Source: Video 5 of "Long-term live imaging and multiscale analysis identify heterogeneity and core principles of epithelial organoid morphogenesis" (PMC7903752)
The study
The authors film mouse pancreas organoids and human cholangiocarcinoma (liver tumour) organoids for up to 7 days, with light sheet and bright-field microscopy, to measure behaviour from single cells to whole cultures, and build a mechanical model of organoid size.

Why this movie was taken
It demonstrates cell segmentation and tracking in live, untreated patient-derived cholangiocarcinoma organoids, grown in matrix in a thin plastic-foil cuvette. Green is LifeAct-mCherry (F-actin); red is H2B-eGFP (nuclei). Red spheres mark tracked nuclei and rainbow lines their tracks, coloured by time. It is a single 3D rendering; viewpoint and overlays change, so apparent motion may come from the camera. Box axes are in µm, labelled every 100. Stacks were taken every 30 min; the caption says 84 to 108 h of a 132 h recording. The printed colour bar runs from time point 1 to 34, which does not match that span or the caption's colour order, so exact frame times are unsure.

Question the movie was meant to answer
How, if at all, do cells move within individual organoids and across neighbouring ones over this period?

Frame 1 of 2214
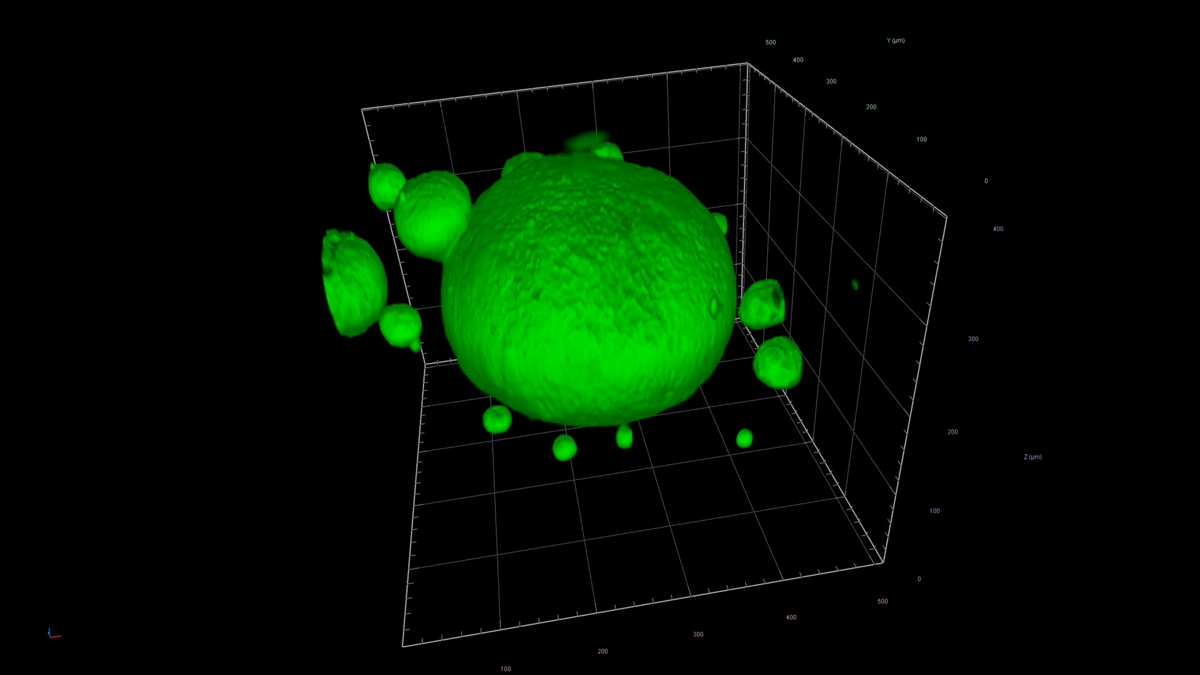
These are tumour epithelial cells from a patient's bile-duct cancer, growing in matrix as separate organoids. In cholangiocarcinoma cultures like this, the cells typically form a polarised sheet around a fluid-filled lumen, with basal sides gripping the matrix and actin-rich apical sides facing inward. Division adds cells, while ion and water secretion probably inflates the lumen, so the wall is held under tension by its cortical actomyosin and junctions. Only LifeAct-mCherry is shown so far, so F-actin outlines whole organoids and no nuclei or tracks are visible yet.

The culture is well established and very uneven in size. One organoid, roughly 300 µm across, dominates a neighbourhood of bodies from about 20 to 80 µm, the smallest perhaps only a few cells. Its rounded, unbroken contour fits a closed epithelium under internal pressure, though this opaque surface hides any lumen. The fine dimpling is probably cell-scale relief in the cortical actin. Some neighbours lie close to or overlap the large organoid, but this view cannot show whether they touch or share cells.

Tracking H2B-eGFP nuclei will test whether cells hold their places, exchange neighbours or circulate together around each organoid, and whether neighbouring organoids move alike. A single time point cannot yet say.

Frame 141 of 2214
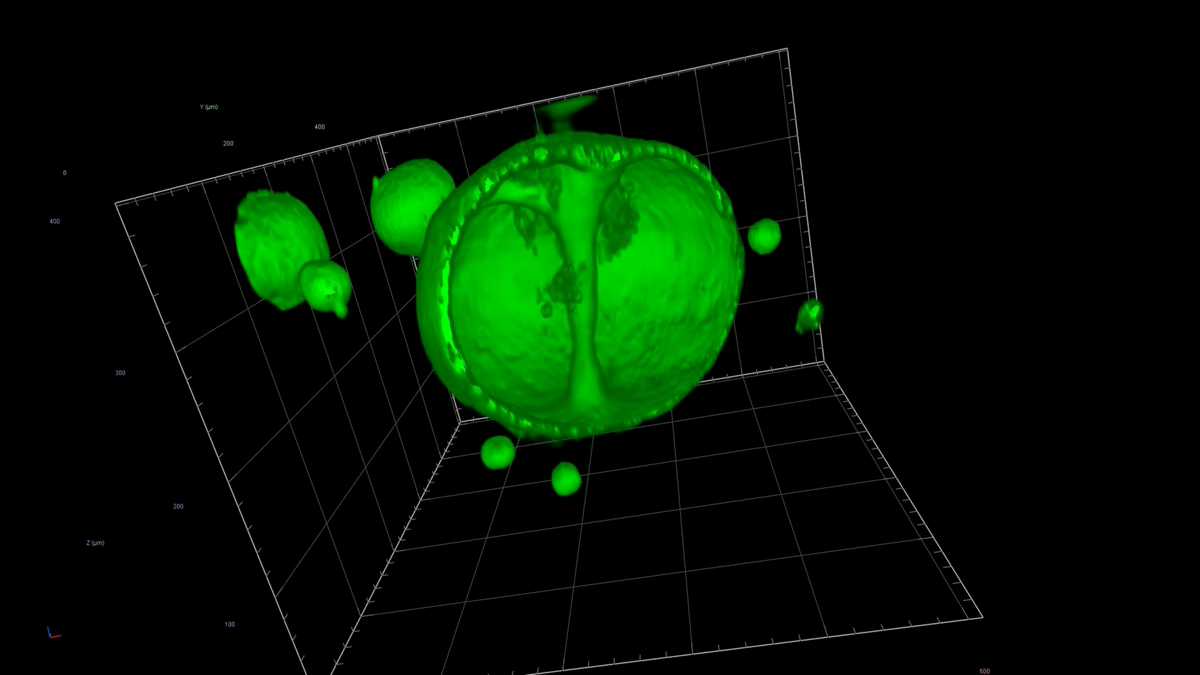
The large organoid proves to be a hollow epithelium enclosing at least two big chambers, which confirms the lumen suspected earlier but shows it is subdivided. A digital cut through the volume opens it; the organoid has not ruptured, and nothing here shows growth or cell movement. Its F-actin-rich wall is thin relative to the cavities, with cell-scale bright beads along the cut edge, which fits a sheet about one cell thick, with actin concentrated at cell cortices and junctions.

A septum spans the cavity and flares where it meets the outer wall, as expected if tension in the joined sheets balances pressure on both sides. It is probably the paired walls of two organoids that met and fused, although lumens that opened separately within one organoid could leave the same partition. Whether it seals the chambers completely is unclear. The dark, ragged patches on the inner faces may be weakly labelled cells or gaps in the rendered signal.

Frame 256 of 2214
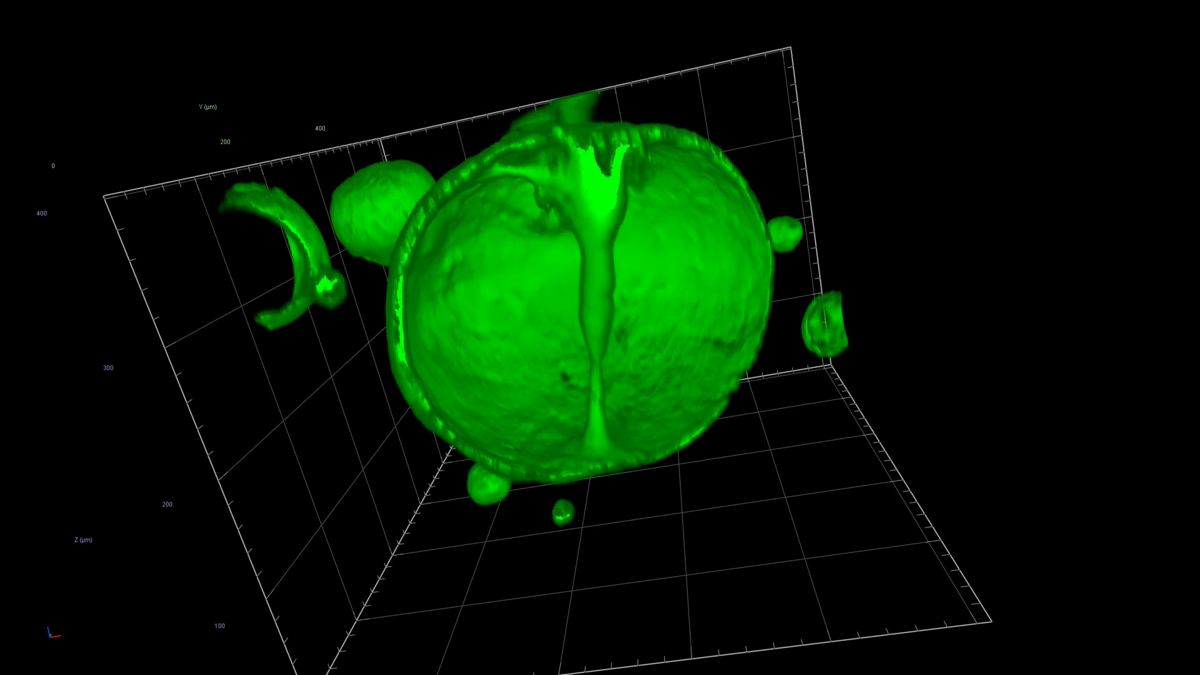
The large organoid is inflating. From about frame 153 the viewpoint, box and digital cut stay still while the recording advances, so the change belongs to the tissue: its outline widens by about 20%, smoothly and on all sides. If growth is equal in all directions, that is roughly 70% more volume, most likily from fluid secreted into the lumen, with cell division possibly adding wall. In patient-derived gut organoids, CFTR-dependent secretion into the lumen drives such swelling (PMC10937908); nothing here reports secretion directly. F-actin still lines a continuous, thin wall, so the epithelium stretches or adds cells without tearing.

The septum responds to the same swelling. Its lower part thins to roughly half its starting width while its upper junction stays broad, as expected if a tissue bridge is drawn out when the walls it joins move apart. It shows no clear breach. The dark inner patches mostly disappear, favouring rendering gaps over lasting weakly labelled cells.

A smaller neighbour opens into a crescent, showing it too is hollow. It probably swelled, or was pushed, through the fixed cut, so this is not rupture. Without nuclei, cell movement within the walls remains untested.

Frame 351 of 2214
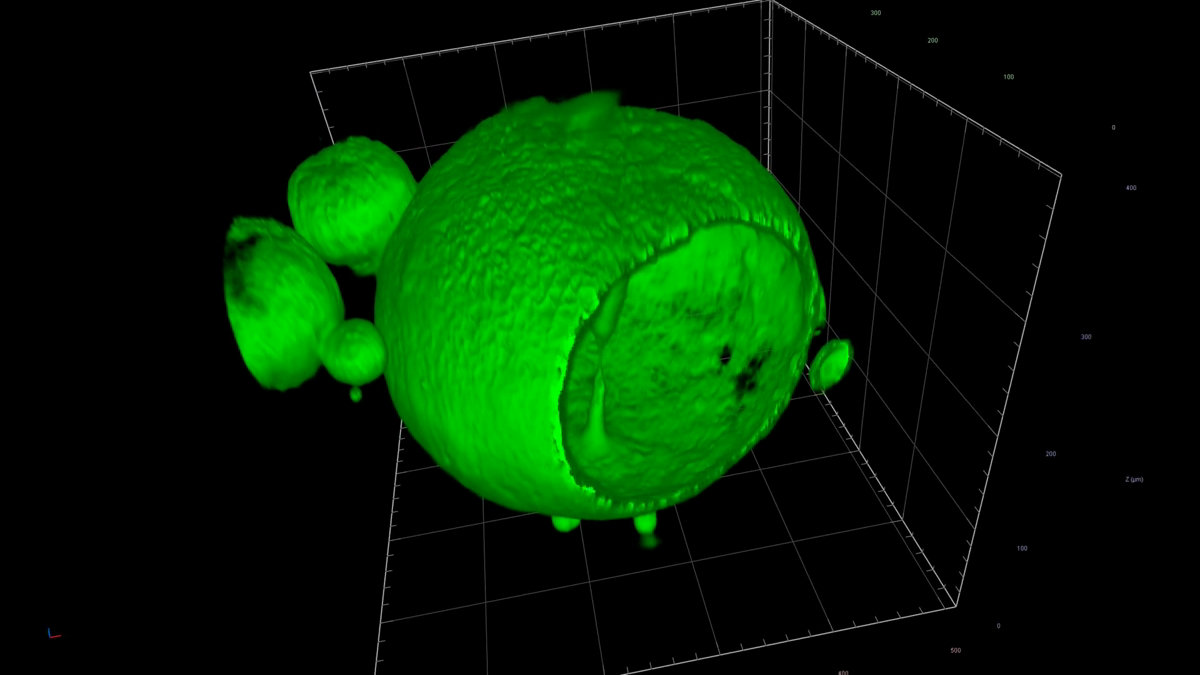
The large organoid keeps inflating until about frame 300, with the viewpoint and digital cut still fixed, and ends about 25% wider than when the recording began to advance. The growth inferred earlier is therefore real. After that the view turns and the cut withdraws, so further broadening and the returning surface are not growth.

As the lumen expands, the septum's waist thins from a narrow column to little more than a thread, broad above and tapering to a foot on the opposite wall. This fits a tissue bridge pulled out between walls that lumen pressure drives apart, and it may be close to parting, although no break is seen. Open lumen surrounds this slender column on the exposed side, so the two chambers noted earlier are probably joined in one cavity. The bridge could be what is left of a fused double wall, or an infolded ridge; no fusion is seen happening.

The crescent fills out into a dome as the cut retreats, and its small neighbour briefly shows an F-actin-rich shell around a hollow, so even small organoids appear to have lumens. The dark holes in the far wall are probably weak signal, not breaches.

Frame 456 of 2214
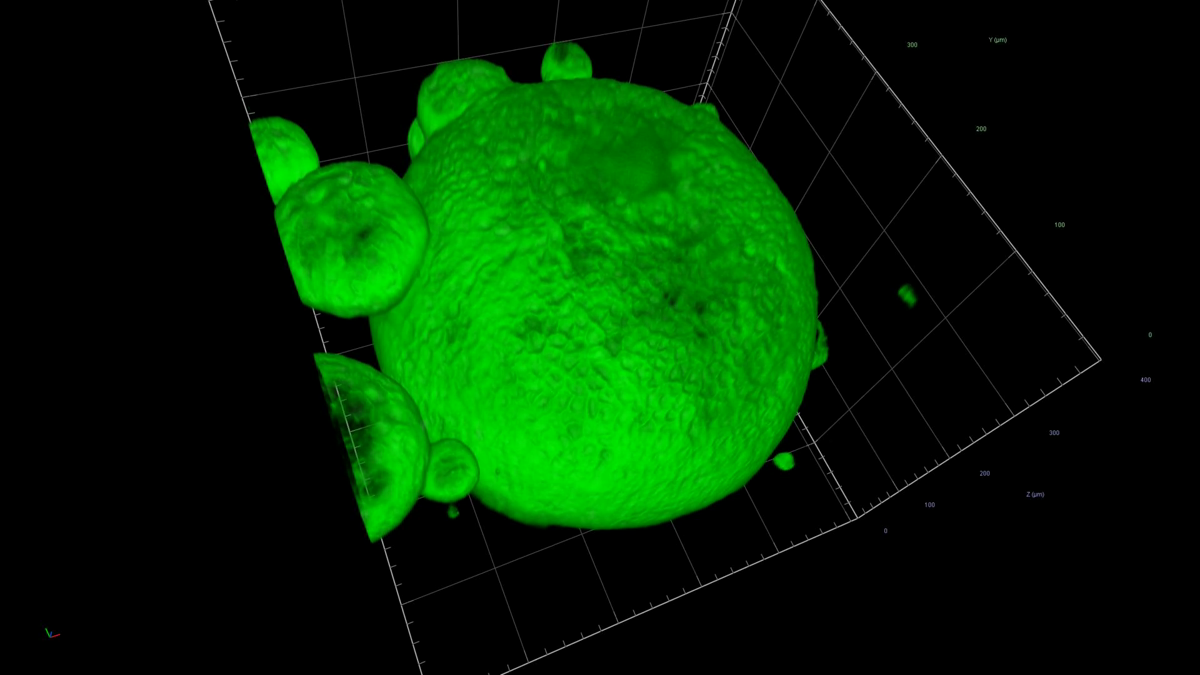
The large organoid now appears as a closed, rounded epithelium, with no sign that it grew or that its cells moved. Its opening shrinks and vanishes as the digital cut withdraws, so this is not wound closure, and the later shifts between organoids fit a turning viewpoint.

The intact surface carries cell-scale F-actin relief but no deep furrow marking the septum inside. If two organoids did fuse, their outer wall has since rounded up, probably because cortical tension and lumen pressure smooth the outline faster than the internal partition is removed; an internal fold remains possible. The dim patches are probably weaker signal or shading, since no breach is evident.

Neighbours, from small hollow organoids to bodies perhaps only one or a few cells across, crowd around it. One small sphere sits between two larger organoids yet keeps its own outline, so closeness alone has not visibly merged them. The half-dome ends flat at the imaged volume's edge, so that shape is probably truncation, not anatomy.

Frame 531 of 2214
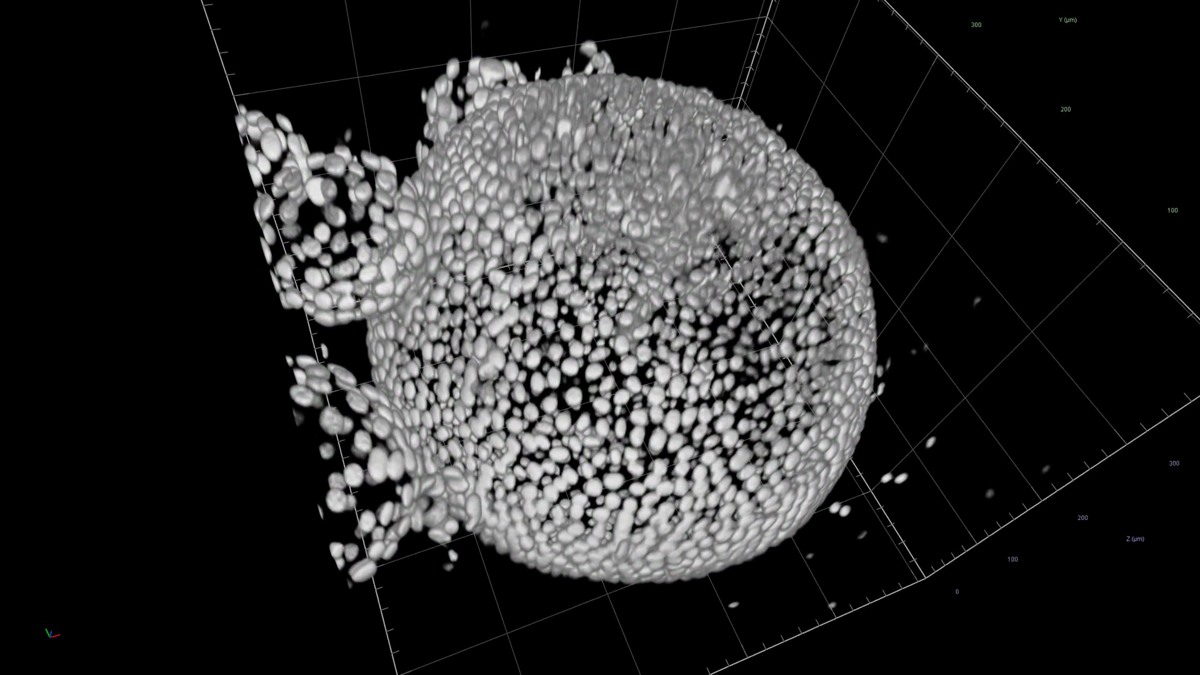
The large organoid's wall is now resolved into its cells. H2B-eGFP replaces LifeAct in the rendering and shows many hundreds of separate nuclei on the visible side, spread over a curved shell. Dark gaps between them open onto a largely empty interior, so this is mostly a single-layered epithelium around a lumen, as the thin F-actin wall suggested. The gaps are cytoplasm and cell borders, not holes.

Nuclei look denser in the upper part, where a curved F-actin band shows through as the outer actin fades. This is probably the septum or fold seen behind the wall, though local crowding is possible.

The smaller neighbours are also nuclear shells, with nuclei more widely spaced, perhaps because their cells are more spread. One tiny body contains two nuclei, possibly sister cells, but no division is seen. Other isolated nuclei lack a visible F-actin outline, so they may be weakly labelled or dying cells.

Apparent enlargement matches the zooming box. The nuclei hold their arrangement, so migration is still untested.

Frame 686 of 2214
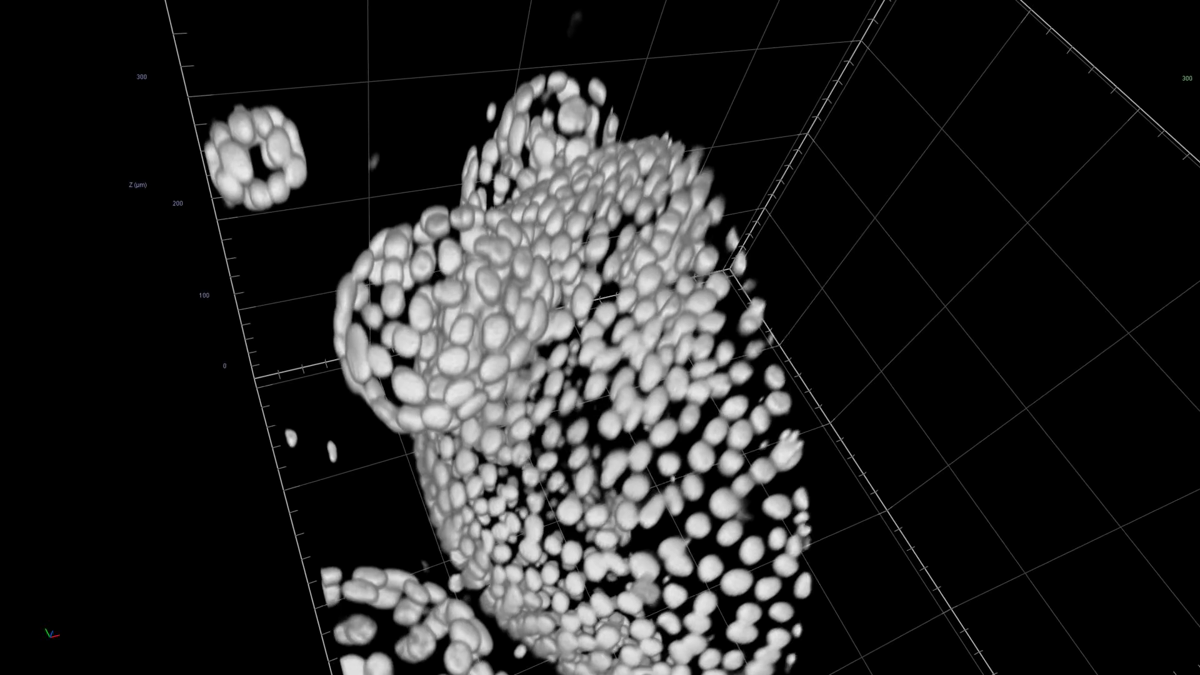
The organoids change here, but the recording appears to run backward. From about frame 565 the nuclei shift in small steps that the turning, zooming view cannot produce: those of the rounded neighbour take up new positions around its shell, and those of the smallest organoid rearrange from a filled face to a ring. Cells therefore do move within these walls, although the order is reversed and the changing view prevents measurement. The large organoid's narrowing is rewinding plus clipping, not collapse.

In the large organoid, part of the wall is a sparse single layer of H2B-eGFP nuclei, often about a nuclear diameter apart, as expected if lumen pressure and wall tension keep its cells broad and flat. Nuclei look packed toward the rim partly because that wall is seen obliquely, so my earlier idea that the neighbours' cells are more widely spread looks doubtful.

A ring of about a dozen visible nuclei around a gap supports a lumen even in the smallest organoid. The larger neighbour rests against the big one, but without F-actin I cannot tell whether their walls are joined.

One bright nucleus in the large wall has finger-like projections, possibly condensed mitotic chromosomes; a dying nucleus or rendering artefact is also possible, and no division is seen.

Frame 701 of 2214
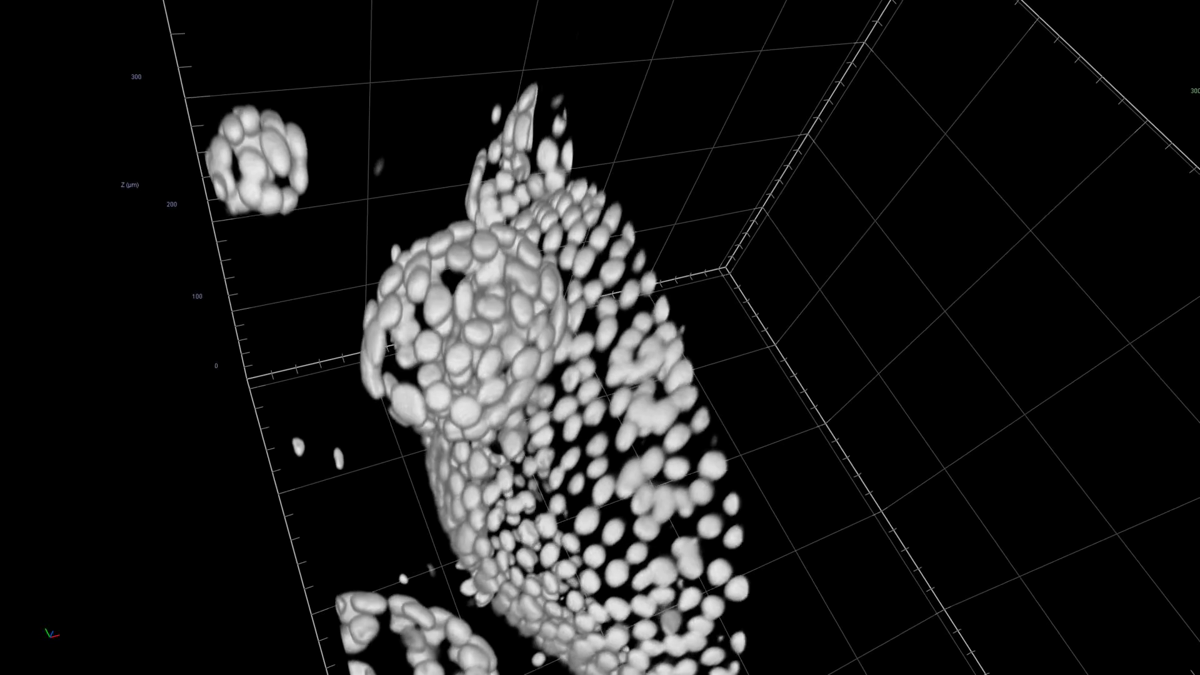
The smaller organoids turn, and this is real cell movement seen in reverse. The reference box barely moves, yet the small ring steps back through earlier arrangements: a large H2B-eGFP nucleus at one side appears to cross the near face, covering the hollow, while other gaps open behind it. The rounded neighbour against the big organoid also presents a different set of nuclei. Since the recording is rewinding, the true passage of cells is opposite to the one shown. The coherent shift suggests the epithelial shell rotates as a sheet, probably driven by actin-based traction of its cells on the matrix, although a few cells rearranging or passive drift would look similar without tracks. Collective rotation is a known mode of spherical epithelia (PMC10039078).

By contrast, recognisable nuclei in the large organoid's wall nearly hold their places. Its far side disappears along an oblique edge that also cuts the organoid behind it, so this is clipping, not collapse. The finger-like nucleus is lost with that side, leaving mitosis unresolved.

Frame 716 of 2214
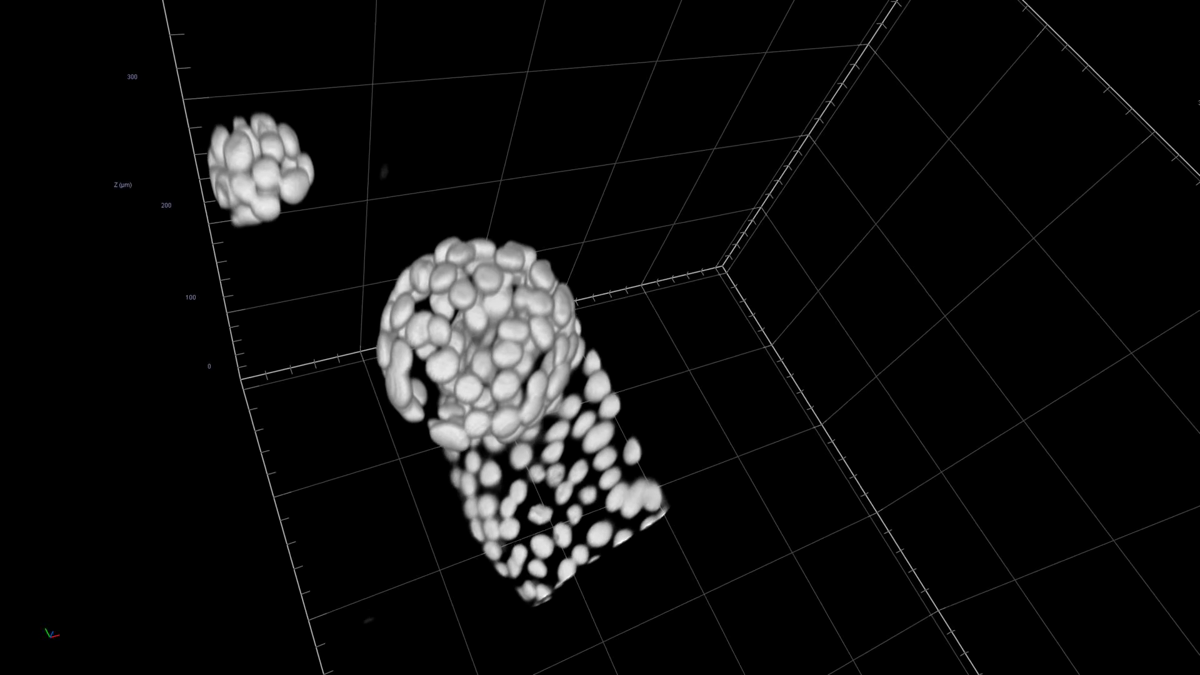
The smaller organoids keep turning as the recording rewinds to what looks like its start, which strengthens the case for real cell movement while reversing its shown direction. In the smallest, H2B-eGFP nuclei cover the hollow, a gap reappears toward one side, and the near face then fills, ending with about 20 nuclei visible. My earlier count of a dozen therefore missed part of the shell. The changes come in jumps separated by near stillness, as expected from successive stacks, while the reference box barely moves. Cells remain in a compact shell as they pass, which suggests collective rotation driven by cell traction on the matrix, although neighbour exchange is possible without tracks.

The rounded neighbour changes more modestly: nuclei on its near face shift by perhaps a nuclear diameter and its whole outline drifts slightly, so rotation is harder to separate from translation. Beside it, nuclei in the large organoid's remaining wall largely keep their arrangement. The rest of that wall and the isolated nuclei vanish because the volume is cropped, not because cells die or leave.

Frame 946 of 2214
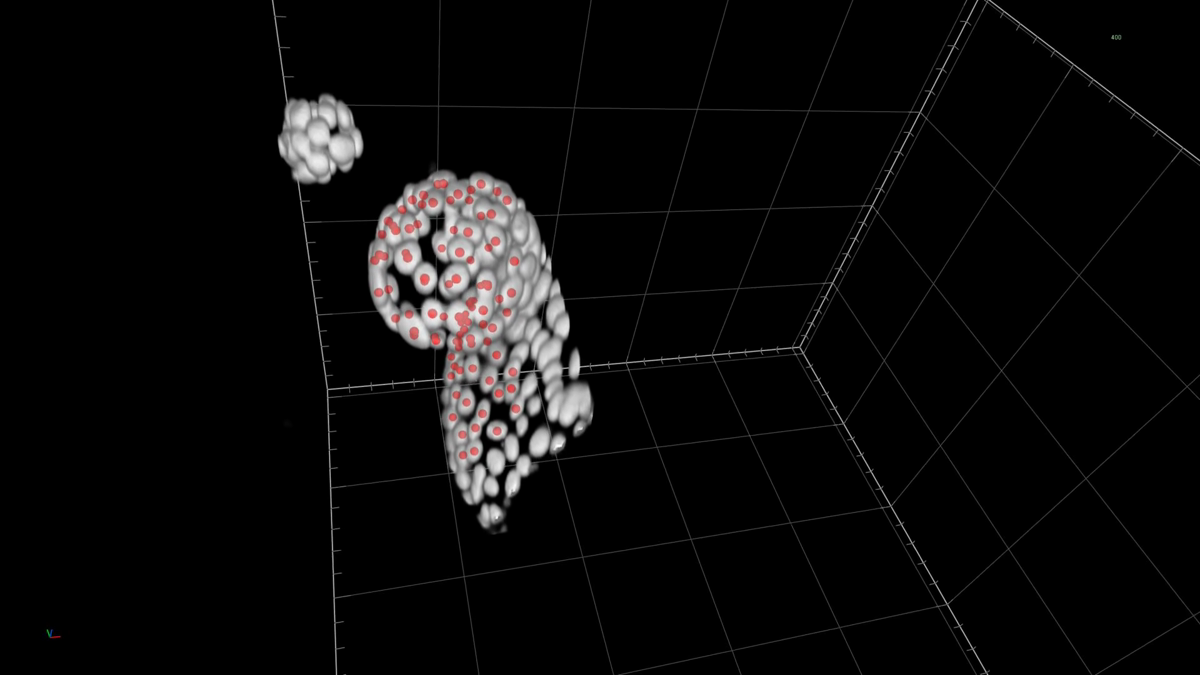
The organoids show no clear growth, division or migration here. Their nuclei keep recognisable arrangements as the view turns with the reference box, and the smallest organoid keeps the same gap between nuclei for most of the interval. Time is probably held, so this turning adds nothing to the earlier case for rotation.

What the view reveals is the neighbour's wall. Nuclei at its rim lie edge-on as a single curved layer, and sparse nuclei beside wide dark gaps let us see into the lumen, while its other side looks more crowded, partly from overlapping front and back walls.

Tracking marks now sit on most of this organoid's nuclei and on the adjoining wall of the large organoid, but not on the smallest one. They crowd where the two shells overlap, so this view alone does not show extra cells, a shared wall or exchange there. The marks identify individual cells, and following them should separate sheet rotation from neighbour swapping or crossing.

